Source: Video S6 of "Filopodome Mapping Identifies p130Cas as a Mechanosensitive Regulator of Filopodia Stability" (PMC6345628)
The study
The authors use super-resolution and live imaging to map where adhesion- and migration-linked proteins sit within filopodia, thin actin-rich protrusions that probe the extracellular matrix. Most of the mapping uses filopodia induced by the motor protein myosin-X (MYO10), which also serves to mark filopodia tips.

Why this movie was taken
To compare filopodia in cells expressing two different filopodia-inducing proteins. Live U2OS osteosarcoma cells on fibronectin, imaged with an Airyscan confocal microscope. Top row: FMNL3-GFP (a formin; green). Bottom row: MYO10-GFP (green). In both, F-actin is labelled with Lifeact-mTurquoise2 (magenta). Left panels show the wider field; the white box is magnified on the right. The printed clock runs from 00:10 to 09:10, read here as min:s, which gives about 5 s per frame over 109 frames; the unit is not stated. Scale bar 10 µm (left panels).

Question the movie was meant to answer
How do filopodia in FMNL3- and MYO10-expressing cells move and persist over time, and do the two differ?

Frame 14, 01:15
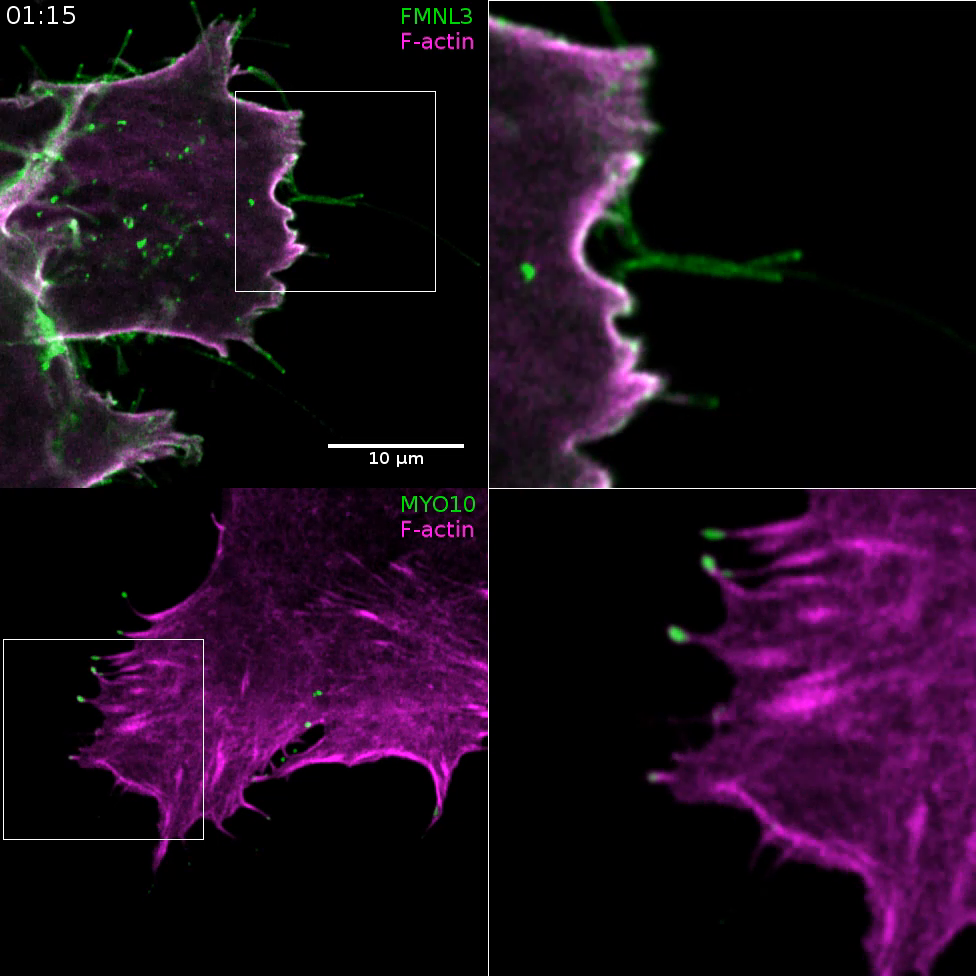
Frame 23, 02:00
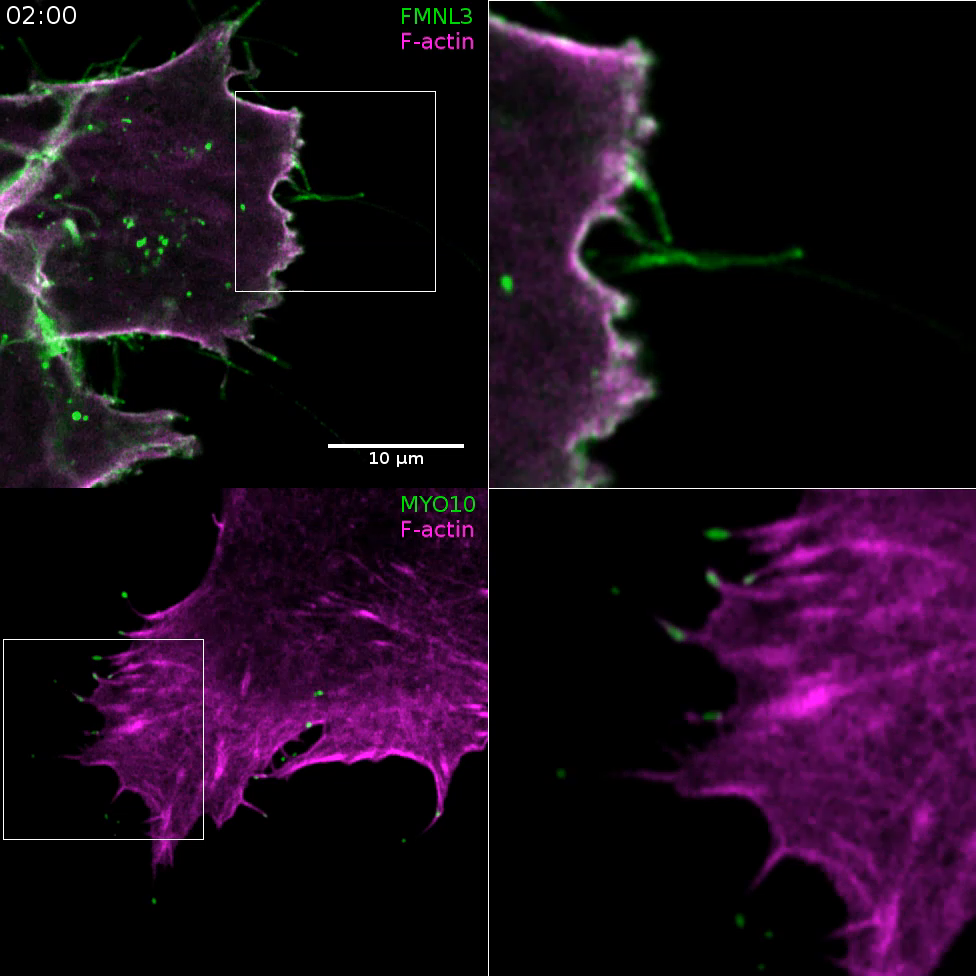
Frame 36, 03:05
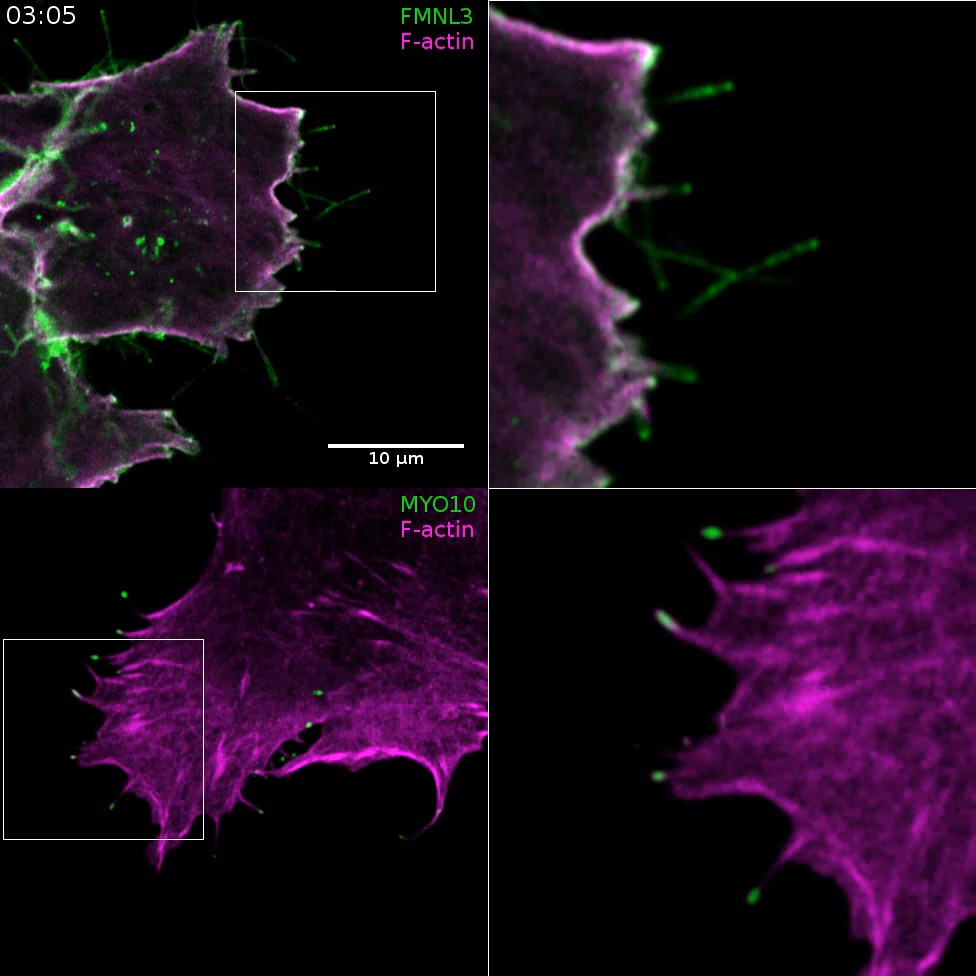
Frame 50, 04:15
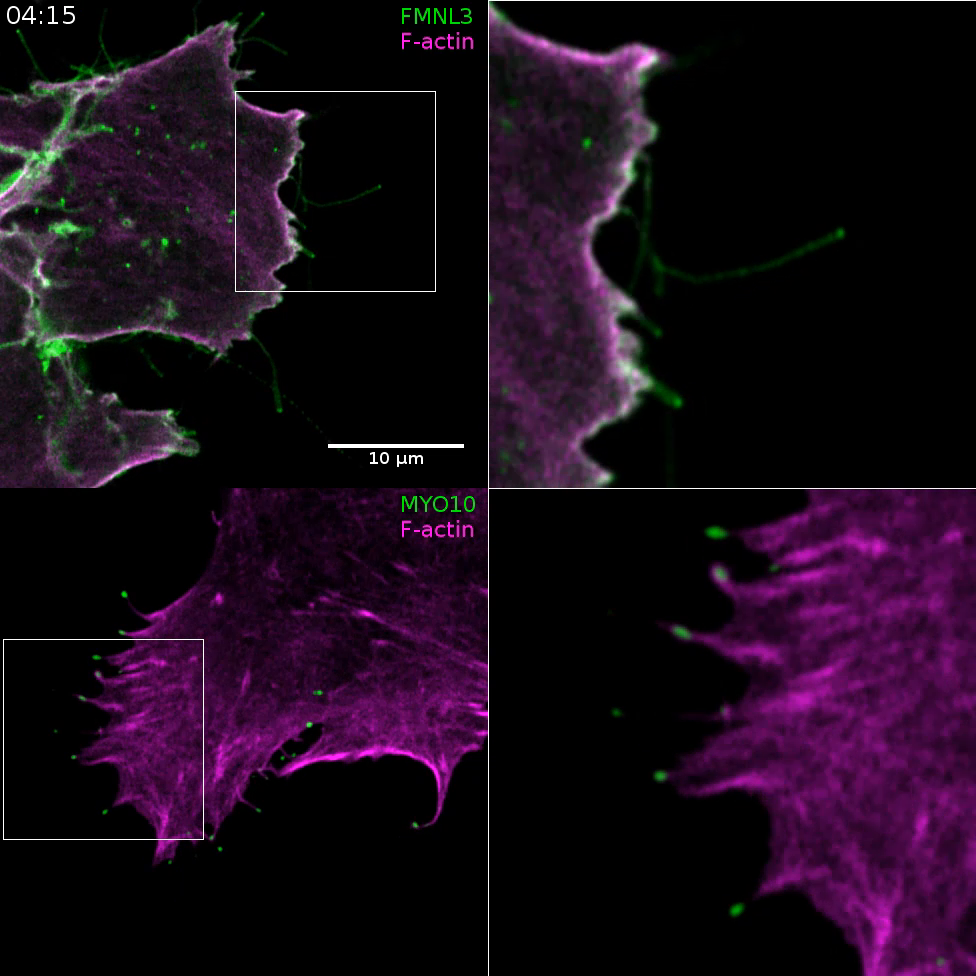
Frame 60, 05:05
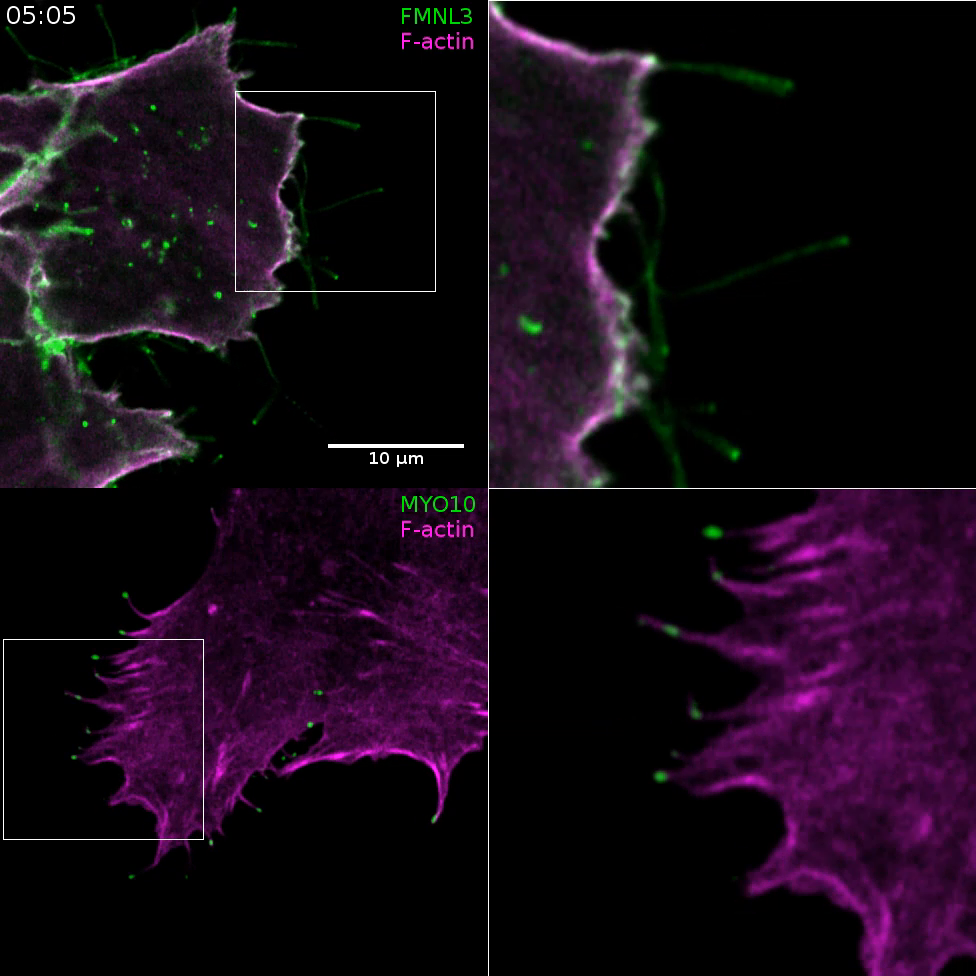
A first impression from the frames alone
Withdrawing MYO10 filopodia stop again at their former pause sites. Seen: the lowest side cap pauses until about 01:15, its filopodium sends a MYO10 spot about 2.7 µm out, then withdraws and halts by 02:55 within roughly 0.2 µm of the old cap position. The third filopodium does the same twice: it extends from about 01:50 and is back near its original place as a bright cap by 03:15, then extends a distal spot from about 04:30 that is pulled back to nearly the same place by 05:30. Three returns to old sites suggest that retraction is caught at a remembered point. Inference: an adhesion or bundle left where the tip paused could act as a ratchet stop. Alternatively, the lamella edge simply limits how far a short filopodium can shorten. The notes describe a stall but not that its position repeats.

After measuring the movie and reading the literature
Filopodia re-extend past tip caps, then return
In one cell, three outgrowths from two paused filopodia ended near the old tip position, but only one stopped there abruptly after its cap had left, and the cell edge was back in the same place at that moment, so a remembered stopping point is not shown.

The tests that would decide this claim cannot be run here: the cell carries no adhesion marker, and the edge had not moved between pause and return in the one clean case. The whole-cell comparison that could be run did not support memory.

Filopodia made by myosin-X alternate growth, pauses and shrinkage. The first reader saw three withdrawals, in two filopodia of one cell, that ended at an earlier pause site. Tracking leaves one of three.

The lowest filopodium behaves as described: its tip goes about 2.7 µm out, withdraws, and stops abruptly about 0.16 µm from the old place. The third filopodium's first return re-forms a cap 0.65 µm short and slides to the old place over about a minute. Its second is no return of the cap: a MYO10 patch stays on the shaft in every frame while a fainter spot extends and merges back. Drift is about 0.1 µm or less.

Two excursions therefore vacated their site, with MYO10 falling to near background. One of two stopped there directly. The other stopped short although F-actin remained at its old site, which speaks against a bundle that catches the tip. In the lowest filopodium a dim actin shaft also remained, but the cell edge had retreated and come back to its earlier position just as the tip stopped. An edge-limited stop predicts the same. Afterwards the cap holds while the edge retreats about a micrometre: anchorage after the stop, not proof of an old anchor.

Across the cell, 15 stalls followed a retraction. Three lay within 0.3 µm of an earlier pause; four were closer than 95% of points at the same edge distance, including the two filopodia picked for being close; seven were about as far from any earlier pause as their path allows.

The residual patch is better supported, though still by few cases: one event here, and one filopodium in Video S4, where a talin-1 patch stays part-way along while a distal spot extends and the actin beyond it withdraws. That the patch here is an adhesion is inference.

The source paper's text passages do not mention this, but Fig 7I plots the movie and appears to show the third filopodium's fixed spot with an outward track. The nearest paper opened, He and colleagues, describes multi-cycle extension from former tips carrying integrin and vinculin; Hu and colleagues describe a non-adherent distal segment beyond an adhesion being recycled. What is left as new is one stop position, confounded by the edge. Imaging MYO10 with talin at 5 s intervals, using returns where the edge has moved, would settle it.

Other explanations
1. Retained anchor or bundle catches the tip (the reader's idea). For: lowest tip makes an abrupt stop 0.16 µm from the old site; a dim actin shaft remains there; the cap later holds while the edge retreats. Against: MYO10 had left the site in both vacated cases (0-3 and 6), and only 1 of those 2 stopped there directly; the other stopped 0.65 µm short although F-actin at its old site remained at 54-63. About 12% for the lowest, 20% for the third's first return.
2. Chance plus a shared axis: a tip withdrawing on the same shaft differs in one dimension only. Of 15 automatically found stalls after a retraction, 3 lay within 0.3 µm of an earlier pause, 8 within 0.7 µm, range 0.00-3.94 µm. Only 4 of 15 were closer than 95% of same-edge-distance points (0.00, 0.01, 0.03, 0.05), including the two filopodia chosen by the reader. Against own withdrawal path, 7 of 15 were about as far from any earlier pause as the path gets (fraction 0.96-1.00). About 23% for the lowest, 20% for the third's first return.
3. Tracking, focus or display artefact. Drift is too small and no frames repeat; the lowest tip's last step (f33-34) is large, so a swap of spots in a single focal plane is not fully excluded. About 5%.

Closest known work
Nearest: PMC5651867 (opened), He et al. 2017. Same: EGFP-myosin X filopodia slow, retract and extend again, the second extension starting from the former tip where integrin-β1, vinculin and Arp2/3 accumulate (n=85). Differs: in the passages read, no measure of where a later withdrawal stops. Left as new: only the position of one stop, confounded by the edge.
PMC4167701 (passages opened), Hu et al. 2014: lamellipodia pause at the distal end of β3-integrin shaft adhesions and the non-adherent distal filopodium bends and is recycled. Same: adhesion kept, distal part lost. Differs: lamellipodial pausing, no MYO10.
PMC6689027 (passages opened), Alieva et al. 2019: MYO10 filopodia alternate growth, pauses and shrinkage; MYO10 patches move along shafts. No site memory in passages read.
PMC8456781 (passages opened): MYO10 FERM needed for integrin activation at tips; spot lifetimes, not stop positions.
PMC6345628: the source.

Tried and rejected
Three independent returns: rejected. My first thought that the lowest shaft had swung about 0.5 µm off the old site was wrong: F-actin column peaks at x=164 lie at y 284-286 against a site at 287. My earlier draft called the lowest filopodium the only vacated case; the third's first excursion also vacates its site (MYO10 6 at f31). Whole-cell null test: inconclusive and on balance unsupportive, with neighbouring filopodia, linking errors and selection mixed in. Scale-bar reading in Video S4 failed, so its distances stay in pixels; its TLN1 peak is near saturation.

